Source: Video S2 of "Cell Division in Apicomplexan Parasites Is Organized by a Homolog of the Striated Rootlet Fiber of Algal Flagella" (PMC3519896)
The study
The authors work on Toxoplasma gondii tachyzoites, parasites that live inside host cells (here cultured human fibroblasts) and build two daughters inside each mother cell. They study striated fiber assemblins (SFAs), relatives of proteins found in the rootlets of algal flagella, and ask where they are and what they do in the parasite.

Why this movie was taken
To follow one SFA protein over time in a living parasite, with the centrosome as a spatial reference. SFA3 is tagged with YFP at its own gene (green). Centrin1-RFP, introduced by transient transfection, marks the centrosome (red; labelled in the first frame). No drug treatment is described. It is a single two-colour view of one parasite, with one centrosome in the focal plane; the parasite outline, nucleus and daughters are not marked. Images were taken every 10 min for 4 h at 37°C; the file repeats some frames. No clock or scale bar is visible in the frames seen.

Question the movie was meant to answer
Where is the SFA3 signal relative to the centrosome, and do its shape, length and position change over time?

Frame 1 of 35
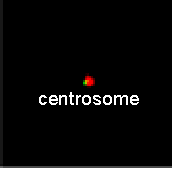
The parasite here is a Toxoplasma tachyzoite growing inside a fibroblast. In other work, tachyzoites divide by building two daughters within the mother: the centrosome, lying close to the nucleus, duplicates, and each copy becomes associated with one growing daughter scaffold of microtubules and membrane as well as with the dividing nucleus. Something must keep each daughter matched to its centrosome and its share of the genome. SFAs are candidates, because their algal relatives polymerise into striated rootlets that run from the flagellar basal bodies, structures closely related to centrioles. The movie asks whether SFA3 builds something comparable in a parasite stage that has no flagellum.

At the start, SFA3 is concentrated in one tiny spot against one side of the Centrin1-marked centrosome, partly overlapping its edge. It is clearly smaller than the centrosome signal and shows no extended fiber. This one-sided placement suggests local accumulation or assembly beside the centrosome rather than a coat around it, although the overlap is too close to the resolution limit to prove contact. The spot is probably an early assembly, but a short remnant or a fiber seen end-on would look similar. With one centrosome in focus and daughters unmarked, the division stage remains uncertain.

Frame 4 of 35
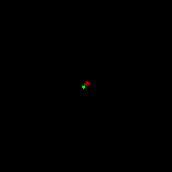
SFA3 has become a brighter, more compact body, and its main mass now lies just outside the centrosome instead of overlapping its edge. The move outward was not gradual: SFA3 first lay as a short streak beside Centrin1, then overlapped it most strongly, and only in the latest step shifted out, swinging roughly 60 degrees around the centrosome. At so short a distance that angle is rough. A faint SFA3 signal still reaches the near side of Centrin1, so the structure may keep one end at the centrosome. Its size has also increased relative to the centrosome, which fits more SFA3 joining a growing assembly. The first frame appears more magnified, so only proportions can be compared, and the weaker peak of Centrin1 could reflect bleaching or focus rather than loss of protein.

Polymerisation from a site beside the centrioles would produce one-sided outward growth, much as algal rootlets extend from basal bodies. A short, barely resolved fiber turning about its base would also carry SFA3 on and off the centrosome like this. SFA3 stays next to Centrin1 in every image, so a brief, chance encounter is less likely, but attachment is not proven.

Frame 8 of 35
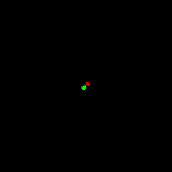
The SFA3 assembly has gained material in one early step and then held steady. Its signal rose by about 70% right after the previous note and has stayed near that level in the next three images, while Centrin1 did not rise with it, so flicker or a general brightening is unlikely. The dense body is now clearly wider than before and larger than the Centrin1 signal.

Its position was less steady than its mass. SFA3 first slid back over the edge of the centrosome, overlapping it, and then moved out again to about its earlier distance, where a faint SFA3 neck bridges toward Centrin1. Returning to the centrosome and leaving again without separating supports a structure tethered at one end more than a free particle drifting away, although a short rod tipping toward and away from the viewer would look the same.

SFA3 is probably being added from a soluble pool too dilute to see, or from new synthesis. The added mass looks rounded rather than linear, so filaments may be bundling sideways or growing along the viewing axis; a fiber is still not resolved. The peak of the Centrin1 signal has brightened again, so its earlier dimness was not simply bleaching and was more likely a focus effect.

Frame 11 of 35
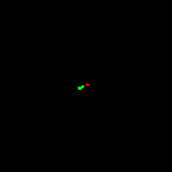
SFA3 now forms a short fiber pointing away from the centrosome, the first resolved rod in this parasite. The rounded body narrows and lengthens step by step until it is roughly twice as long as wide, with its bulkier end farthest from Centrin1. The far end reaches farther out while the near end still faces the centrosome, as expected of a rootlet-like polymer. The area of SFA3 signal has grown little, however, so part of the lengthening may be a fiber seen obliquely before and now turning into the focal plane, or existing material being rearranged, rather than new subunits alone.

A narrow dark gap now separates the fiber from the Centrin1 signal, where a faint SFA3 neck bridged them before. The tether I inferred earlier is therefore less certain: the fiber may have detached, or an unlabelled or out-of-focus linker may span the gap. The Centrin1 spot is also smaller, so focus could exaggerate the separation. Their continued alignment slightly favours a remaining link.

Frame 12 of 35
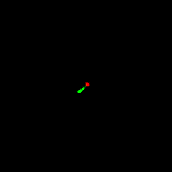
The SFA3 fiber is reaching farther from the centrosome while staying joined to it. The faint SFA3 neck is visible again, and a little SFA3 signal overlaps the near side of Centrin1. The gap in the previous note was therefore probably a thin or out-of-focus stretch, not detachment. The far end now lies about a quarter farther out, and the fiber has swung roughly 20 degrees while still pointing back at a nearly stationary centrosome. A fiber anchored at its base would pivot this way, although the whole parasite turning would look similar.

The fiber is also slimmer and tapers toward the centrosome, with most SFA3 at the far end. Its signal area has not clearly grown, so rearrangement or tilting into focus could explain the lengthening as well as new polymer. The heavy far end may be where it meets a growing daughter scaffold, but that is a guess because daughters are unmarked.

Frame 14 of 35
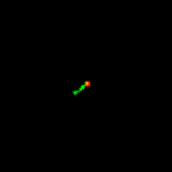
The SFA3 fiber now runs continuously from the centrosome to a tip about 40% farther away than before, its greatest reach so far. Its base overlaps much of the Centrin1 signal, which strengthens the case for an anchored end, although a base lying above or below the centrosome would look the same.

How much of this is new polymer is uncertain, because the centrosome looks larger too. Total Centrin1 signal rose by nearly 80% and its spot widened by about a quarter in the same step in which SFA3 signal doubled and the fiber widened. A change in focus, exposure or display scale would enlarge both; measured against the size of the centrosome spot, the gain in reach is only about a fifth. Growth or tilt into focus may still contribute, since SFA3 increased somewhat more than Centrin1.

The lengthening was not steady. The fiber first swung about 10–15 degrees and looked slightly shorter, then swung back and appeared much longer, while the centrosome barely moved. A fiber pivoting or tilting at its base fits this, as does rocking of the whole parasite, so the earlier swing was not a lasting reorientation.

SFA3 is also no longer concentrated mainly at the tip: a dense stretch near the centrosome and a fainter distal patch are joined by a thinner segment. This weakens my guess that the heavy end marked a daughter contact.

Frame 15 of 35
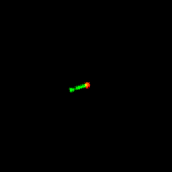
The SFA3 fiber swings about its centrosomal end with little net lengthening. It turns by about 20 degrees while the centrosome hardly moves, yet its reach increases only about 5%, too little to call new outgrowth. SFA3 signal along it rises by roughly a quarter while Centrin1 is unchanged, so the fiber may be thickening with new SFA3, although coming better into focus would do the same. The slight bend seen before has straightened, so the fiber is not perfectly rigid, and the base still overlaps the near side of Centrin1. Keeping its length and base through this swing, unlike the earlier one, strengthens the case for an anchored rod, although rotation of the whole parasite would still look much the same.

SFA3 now fills an evenly bright shaft beside the centrosome, then thins to a narrow waist before a compact distal patch. That outer patch is bright again, so its earlier dimness was probably tilt or focus, not sparse polymer. Because the patch persists through the swing, it may be a distinct end of the fiber, perhaps where it meets a daughter scaffold. The waist could equally be a twist or an out-of-focus stretch, and no daughter is marked.

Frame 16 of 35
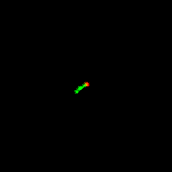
The SFA3 fiber stays attached to the centrosome's near side but now reaches only about four-fifths as far. It has also swung back by roughly 15–20 degrees around a nearly stationary Centrin1 spot. A rod tipping about 40 degrees out of the focal plane would shorten this much, so the change need not mean disassembly.

The centrosome gives a second warning: its Centrin1 signal dropped by more than a third and its spot shrank, while SFA3 signal fell by only about a quarter. Measured against the smaller centrosome spot, the fiber is barely shorter. A change in focus, exposure or display scale affecting both proteins could therefore account for much of this step.

The distal patch also argues against simple loss of subunits from the tip: it is still present, but closer to the centrosome, with a thick stretch of SFA3 just behind it. The whole fiber looks compressed, although loss of polymer near the thinner base could also draw the patch inward. Recovery of its length would favour tilt; continued shortening with Centrin1 steady would favour disassembly.

The waist is also less distinct, which weakens the idea that the patch is a separate daughter-contact end.

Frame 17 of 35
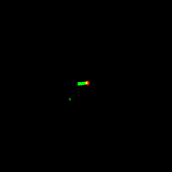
The SFA3 fiber has shortened again, to roughly two-thirds of its previous reach and just over half its maximum, while its base still overlaps the centrosome's near side. By the test I set earlier, continued shortening shifts the balance toward disassembly, and the area of SFA3 signal has fallen too. It has also swung another 30 degrees or so around an almost stationary Centrin1 spot, so tilt is not excluded: a full-length rod would need to tip nearly 60 degrees out of focus to look this short.

The distal patch is no longer distinct, leaving a compact, fairly even rod. Polymer may therefore have been lost or broken off at the outer end, although foreshortening could merge the patch with the shaft.

A faint separate SFA3 spot has appeared well beyond the former tip, with no Centrin1 beside it. It could be a shed fragment, a second assembly whose centrosome is out of focus, or background. Its dimness and single appearance so far do not identify it.

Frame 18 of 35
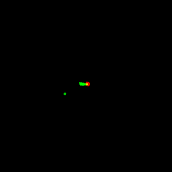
The SFA3 fiber remains anchored to the centrosome but is losing signal. It reaches about 10–15% less far, and its total SFA3 signal has dropped by more than a quarter while Centrin1 is nearly unchanged. Tilt alone would shorten the fiber without removing so much signal, so this leans toward real loss of SFA3 polymer, although part of the fiber could have left the focal plane. Its shaft is narrower next to Centrin1 and thicker toward a blunt outer end, so material could be thinning near the base; a thicker far end gives no support to simple erosion from the tip.

The separate SFA3 spot has persisted and become brighter, so background is now unlikely. It has moved about 20 degrees around the centrosome while its distance from Centrin1 changed only about 5%, which makes a fragment drifting steadily away less likely. The fiber hardly turned in the same step, so the two are not carried round together by a simple in-plane rotation of the parasite. The spot may be a second SFA3 assembly or a remnant held elsewhere in the parasite, possibly at a pole, but no marker shows which.

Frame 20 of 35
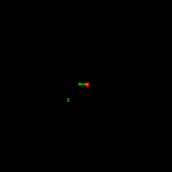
The SFA3 fiber has stopped shortening: it is still rooted on the near side of the centrosome, and its reach has recovered by roughly 10%. That interrupts the shortening trend. The fiber is now thinner and much dimmer along its length, with its signal down by about 40%, a drop that came almost entirely in the latest step. Subunits could be leaving all along the polymer. Centrin1 stayed bright and the separate SFA3 body did not lose signal overall, so a general loss of YFP by bleaching is unlikely, but the fiber alone may have slipped out of focus. One dim frame cannot establish disassembly.

The separate body has changed from a dot to a short, two-lobed rod, perhaps a second small fiber or two adjacent spots. Its peak is lower but spread over a larger area. It has reversed direction, moving back about 15 degrees around the centrosome at nearly constant distance, while the fiber tipped the other way and then partly returned. Independent motion argues against rigid rotation of the whole parasite as the only cause. No Centrin1 marks the second body, so its origin remains unknown.

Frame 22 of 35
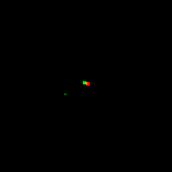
The SFA3 fiber has collapsed into a short, thick stub on the same side of the centrosome, its base still touching Centrin1. Reach fell only slightly at first, then dropped in the latest step to roughly 55–70% of its previous value, depending on whether a faint outer fringe is counted. SFA3 brightness recovered before that drop, so the earlier dimming was probably focus or tilt, not lasting YFP bleaching or subunit loss all along the polymer.

The stub is wider, as expected if a rod tips steeply out of focus and its signal stacks along the viewing axis. But its total SFA3 signal also fell by about a third while Centrin1 did not fall. Tilt alone should keep most of that signal, unless the outer part left the focal plane or saturation hides it, so loss of polymer from the outer end is a serious alternative. Both may contribute, and this single step cannot separate them.

The separate SFA3 body has shrunk to one dim spot, perhaps dissolving or leaving focus. It and the fiber turned about 10 degrees the same way around the centrosome in the latest step, partly reviving whole-parasite rotation; yet the body's distance barely changed, so a tilt of everything together is less likely.

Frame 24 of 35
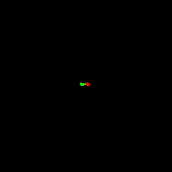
The SFA3 fiber has re-extended from its stub, so the collapse I described was at least partly reversible. After one more image as a stub, its outer end now lies roughly 20–50% farther from the centrosome, depending on whether the stub's faint fringe is counted, and about four-fifths of the reach before the drop is back. It also swung about 15 degrees around an almost stationary Centrin1 spot. A rod tipping back toward the focal plane would do this without new polymer, so tilt probably contributed to the stub. SFA3 signal rose only slightly, however, to about three-quarters of its level before the collapse, so some SFA3 may have been lost for good. Rapid regrowth is still possible.

Most SFA3 now sits in a thick outer body, joined to the centrosome's near side by a thin neck, with less overlap than before. The fiber may be thinning or loosening at its base, but similar necks have come and gone, so this does not yet show detachment.

The separate SFA3 body is no longer visible in either image. Because it dimmed first, it may have disassembled, though it could equally have left focus.

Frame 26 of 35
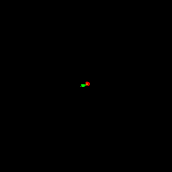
The SFA3 fiber keeps its hold on the centrosome while its length fluctuates and its outer part becomes slimmer. It first pulled in to about three-quarters of its reach and then returned to nearly the previous value, swinging a total of about 20 degrees around an almost stationary centrosome. Such quick shortening and recovery fits a short rod rocking at its base, in and out of the focal plane, better than steady growth or loss. SFA3 again overlaps the near side of Centrin1, so the thin neck in the previous note was not the start of detachment.

The dense outer body is smaller and lies roughly a tenth closer to the centrosome, leaving only a faint, narrow tail at the former reach, and total SFA3 signal is about an eighth lower. Polymer may be thinning from the outer end, or the tip may be bending out of focus; this small change cannot separate the two. The separate SFA3 body is still absent, which makes a momentary focus lapse less likely and modestly favours its disassembly, although it could have moved out of the focal plane for longer.

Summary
In this *Toxoplasma* tachyzoite, SFA3 assembles beside the centrosome into a pivoting, rootlet-like fiber and is then largely lost while Centrin1 remains. SFA3 was a small spot on one side of Centrin1 at the start, gained most of its early mass in one step at frame 5, exceeded the centrosome in size by frame 8, and formed a resolved rod by frame 11. Reach peaked at frames 14–15, with the base overlapping Centrin1; Centrin1 also looked larger and brighter there, so the peak is partly focus, exposure or display scale. The fiber was about half that length at frames 17–18, a stub at frames 22–23, and about 40% of maximum at frame 26. In frames 27–35 it flickered between stub and short rod and faded; by the end SFA3 was a dim remnant on the centrosome with about 6% of its peak signal, while Centrin1 was as bright as in frames 18–26. Such a fiber could link centrosome and daughter scaffold; this movie marks no daughter. Frames 2–35 all differ, which does not fit one image every 10 min for 4 h, so events are given by frame, not by time.

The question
The movie answers position clearly and dynamics in outline. SFA3 stays beside the centrosome throughout, on broadly one side, as a spot, rod (frame 11), long fiber (frames 14–16) and final remnant; the frame 11 gap closed by frame 12. Its shape, length and direction change. Single-step changes of length cannot be separated from tilt or focus, but the sustained fall of SFA3 against steady Centrin1 makes real loss likely. Fading by YFP bleaching is not excluded here; in the companion movie of SFA3-YFP, one vacuole's bodies appear and vanish while a neighbour's in the same field brighten, which bleaching alone would not do. Physical attachment is not proven. A second SFA3 body without visible Centrin1 (frames 17–22) means not all SFA3 lies beside this centrosome. Function and division stage are not addressed here; other work reports that the fibers form after the centrosome splits, reach the apical ends of the daughters and are needed to build them [PMC3519905].

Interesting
1. A second SFA3 body appeared in frames 17–22, was briefly two-lobed, then vanished. It moved back and forth around the centrosome at nearly constant distance, about 1.3 times the fiber's maximum reach. The companion movie often shows two SFA3 bodies per parasite, sometimes more, so it may be a sister fiber whose centrosome is out of focus; a shed piece or SFA3 at a pole is also possible. Its presence is fairly certain, its identity is not. Three-dimensional imaging with Centrin1 and daughter and apical markers would test this.

2. The fiber swings about 15–30 degrees between many images while the centrosome barely moves. It may be a rod hinged at its base, its outer end perhaps carried by a growing daughter. Moderately sure of pivoting, unsure of cause. Volumetric imaging with a daughter-scaffold marker would separate this from parasite rotation.

3. A small SFA3 remnant stays at the centrosome after the fiber is gone (frames 33–35), resembling the starting spot. It may be a base that survives disassembly and could seed the next fiber. Low confidence, because the signal is near the detection limit. Following one centrosome through the next division would test it.

